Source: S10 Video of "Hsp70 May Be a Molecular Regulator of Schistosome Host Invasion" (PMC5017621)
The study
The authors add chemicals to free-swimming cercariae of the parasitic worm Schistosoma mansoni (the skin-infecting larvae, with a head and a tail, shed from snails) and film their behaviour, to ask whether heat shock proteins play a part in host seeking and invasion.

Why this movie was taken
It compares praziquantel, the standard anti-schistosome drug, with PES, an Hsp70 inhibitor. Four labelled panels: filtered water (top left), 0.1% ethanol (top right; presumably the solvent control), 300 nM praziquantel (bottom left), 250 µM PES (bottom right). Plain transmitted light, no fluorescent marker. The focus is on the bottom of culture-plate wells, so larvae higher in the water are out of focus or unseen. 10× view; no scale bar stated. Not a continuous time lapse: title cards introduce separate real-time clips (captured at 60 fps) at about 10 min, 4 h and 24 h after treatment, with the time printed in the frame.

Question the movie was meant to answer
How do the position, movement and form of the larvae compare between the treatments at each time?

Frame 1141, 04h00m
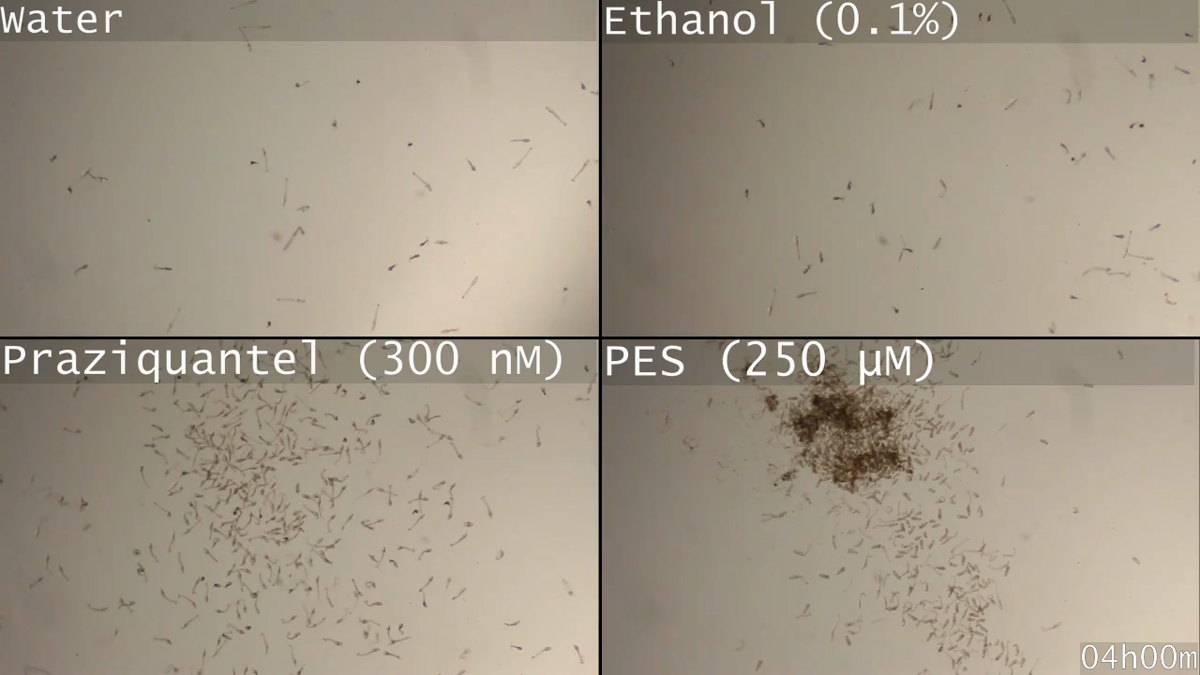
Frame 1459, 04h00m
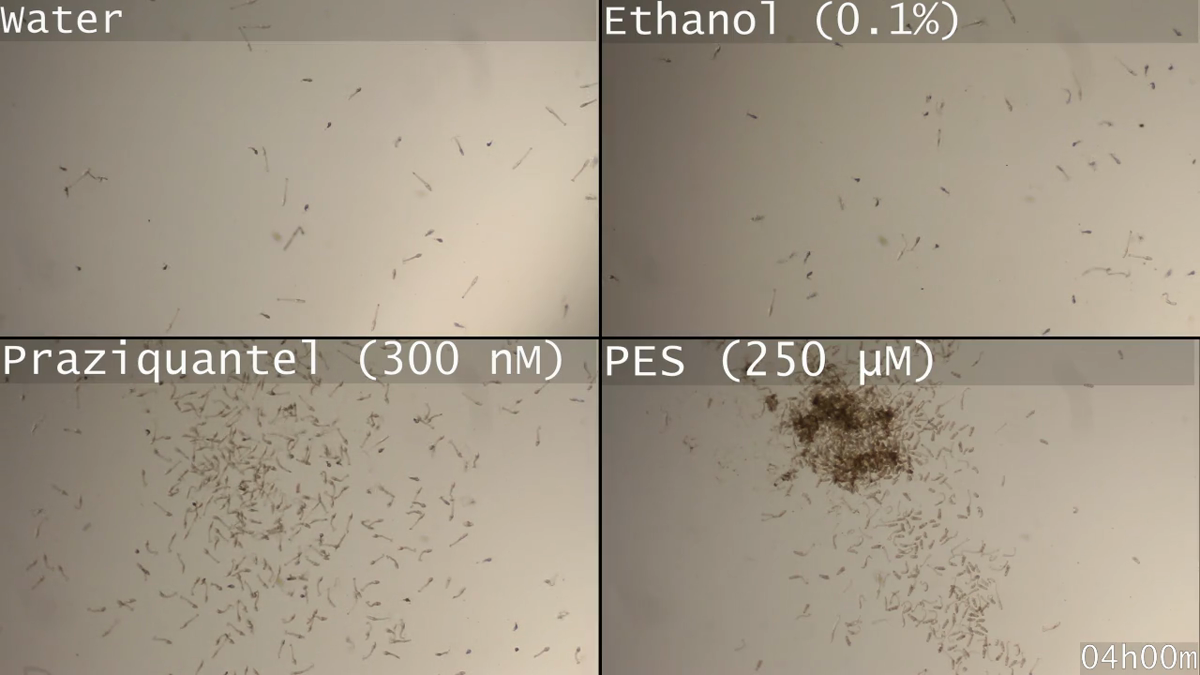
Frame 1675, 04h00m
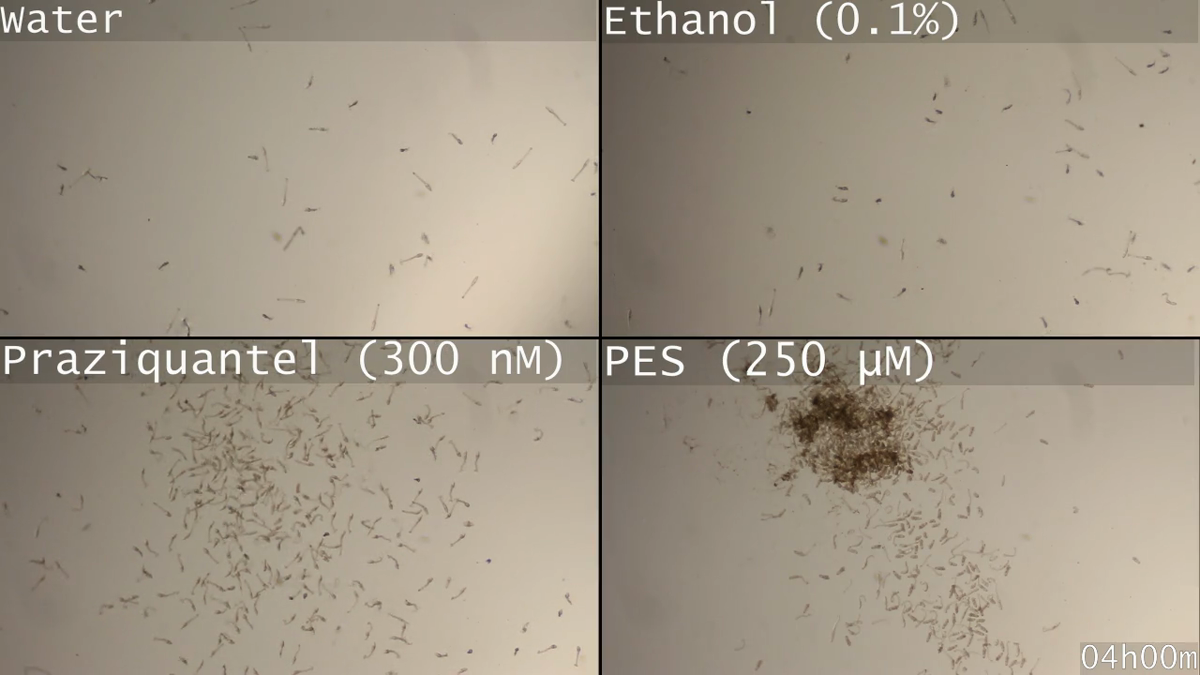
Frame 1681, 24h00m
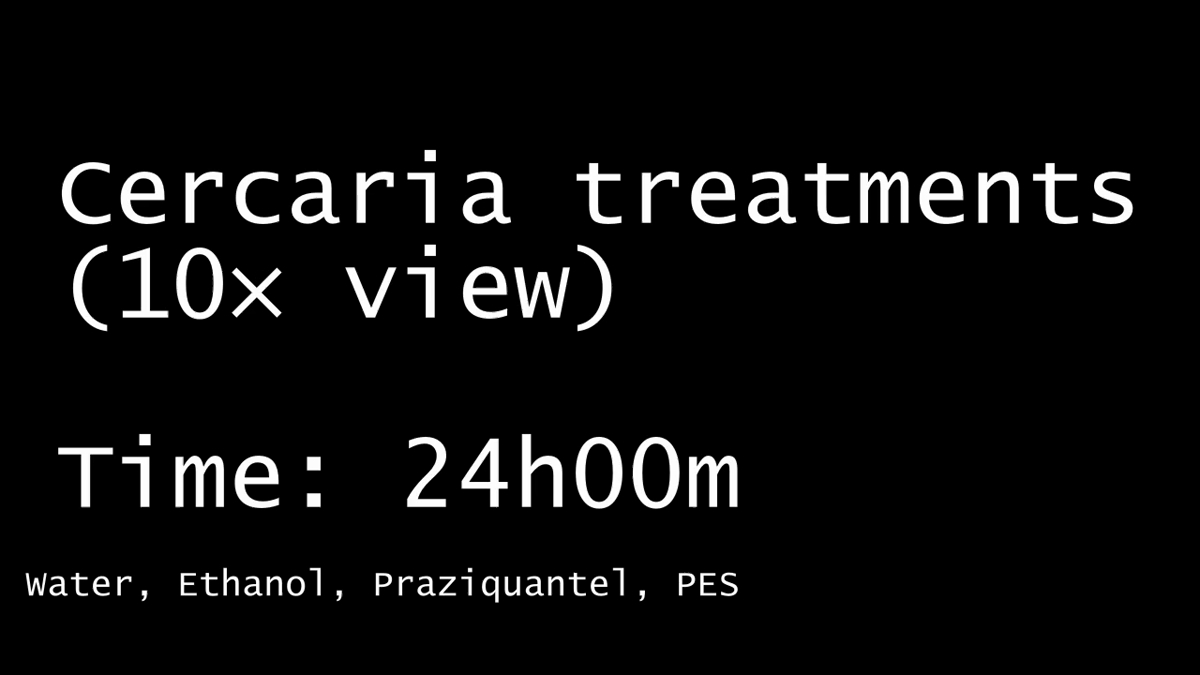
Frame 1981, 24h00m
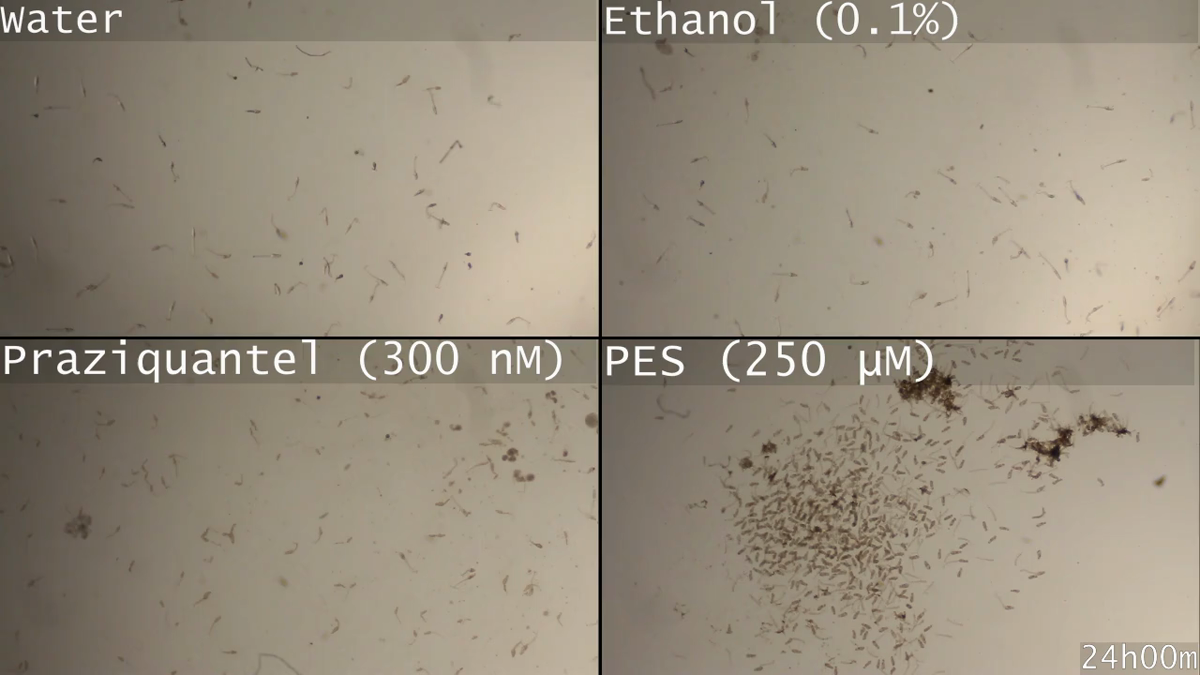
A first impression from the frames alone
PES cercariae separate into firm tailless bodies and free tails without a host, while praziquantel larvae mostly keep their tails. Seen: by 4 h many PES larvae are short body-sized rods with thin free tails between them, and at 24 h tailless bodies dominate. At 4 h praziquantel larvae, equally stuck on the bottom, mostly still carry tails. Known: tail shedding normally accompanies skin entry. Inference: settling and failed swimming do not by themselves cause tail loss, so PES either weakens the body-tail junction or sets off part of the transformation programme without a host. The clean separation and firm bodies leave the shedding reading open, but toxic breakage fits equally well.

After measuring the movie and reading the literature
PES makes parasite larvae drop their tails
Schistosome larvae given the Hsp70 inhibitor PES lose their tails within hours, in one close-up field while the bodies could still move, and praziquantel-treated larvae mostly keep theirs; the paper already reports the contrast, and another drug in its movies also gives tailless bodies by 22 hours, so tail loss alone does not prove transformation.

What is untested comes first: no tail was filmed coming off, and there is no killed-larva, viability, gland or dose-matched control. The cause of tail loss is therefore inferred.

The observation itself is real. With labels hidden, tailless larvae under PES were 0 of 21 scorable at 10 min, 8 of 12 at 4 h and 12 of 17 at 24 h; under praziquantel 2 of 15 at 4 h and 1 of 15 at 24 h. A second praziquantel session at 24 h gave 4 of 15, so tails are mostly, not almost always, kept. Each treatment is one well, and many crops were unscorable. Skeleton length did not show the 24 h contrast.

The larvae are not matched at 4 h: praziquantel larvae still move (index 0.57) and PES larvae hardly do (0.04). At 24 h both are still.

PES tail loss repeats clearly in S4 and S9, 2 of 4 other PES movies opened. S8 reuses the S10 footage. S9 best addresses death: at 2 h, 8 of 12 chosen tailless bodies clearly bent or changed length, 2 slightly, 2 hardly. In that field tails had come off living larvae. Two weaker motility measures were confounded or inconclusive, and at 50 µM loss after death is not excluded.

Transformation and injury remain close. Similar behaviour with skin lipid favours transformation. UV-damaged cercariae also lose tails while heads live. In the paper's own MKT-077 movie, which it describes as non-honing with increased death, many larvae at 22 h are tailless: 23 of 38 against 7 of 26 controls, and on rescoring 18 of 39 against 1 of 19 in water. Scored together, MKT-077 and praziquantel do not differ significantly (p=0.23), which reversed my first comparison. So tail loss is not specific to early settling, but I cannot say the two drugs act differently.

The paper already reports PES tail loss, the praziquantel contrast from this movie, and the inference that tail loss needs signalling beyond settling (Fig 2L). Figs 3 and 4 add only 2 h views. Praziquantel was given at a far lower concentration than PES, and separation under praziquantel is cited for another species, so the contrast may depend on dose.

What is left is a modest caveat: the MKT-077 tailless bodies weaken tail loss as proof of transformation. Timed single-larva films with viability staining and killed larvae would decide.

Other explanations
(1) Injury weakening the junction in living larvae, about 45%. For: UV-damaged S. mansoni lose tails with heads alive and become sticky. MKT-077, which the paper calls non-honing, has low motion (0.03-0.10) and many tailless bodies at 22 h: session 1 (50, 250, 500 µM) 23 of 38 tailless vs 7 of 26 in water+DMSO, p=0.011; session 2 (50, 250 µM) 18 of 39 vs 1 of 19 in water, p=0.002. The two sessions use the same wells and are not independent. Against: early active settling and likeness to skin-lipid treatment.
(2) Post-mortem breakage only, about 5%. Against: moving tailless bodies in S9; motionless PZQ larvae mostly tailed. For: PES 50 µM and MKT-077 show separation when still.
(3) Tearing in clumps or by handling, about 2% as main cause: mats exist but lone tailless bodies lie outside them; untested for a fraction.
(4) PZQ contrast due to dose (300 nM vs 250 µM PES) or to fewer larvae left in view, not a separate pathway: open, no probability given; it is not exclusive with the above. A paper I opened cites separation of S. japonicum tails under praziquantel (original unread).

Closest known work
Nearest: PMC5017621 (opened), the same finding, contrast and movie; it differs in treating tail loss as transformation. Nearest outside it: PMC8284627 (opened, passages), UV-damaged S. mansoni cercariae detach tails without a host while heads live; same outcome, different cause, read as damage. PMC8763507 (opened, passages): plant extracts, counts tail detachment as death, cites Xiao et al. on praziquantel. Abstract openings only: PMC3597483 (tail casting in transformation), PMC5071895 (somule signalling), PMC6797223 (rotifer compound paralysing cercariae).
What is left as new: only the caveat that MKT-077 larvae also show body-tail separation by 22 h, plus the reused PES panel. Not found in the passages or searches, which were limited to open papers.

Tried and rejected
MKT-077 vs PZQ difference: my first value (p=0.0005) compared different scoring sessions; scored together it is p=0.23, so I withdraw it. Skeleton length as a 24 h tail score: fails. Automatic selection of moving tailless bodies: found only 2 and was inconclusive; replaced by following 12 chosen bodies by eye. S8 as a replicate: rejected, shared footage. Post-mortem-only loss: rejected for the moving S9 bodies only. Delay of tail loss by Z-VAD-FMK at 2 h: a lead only, one crowded field, not counted.

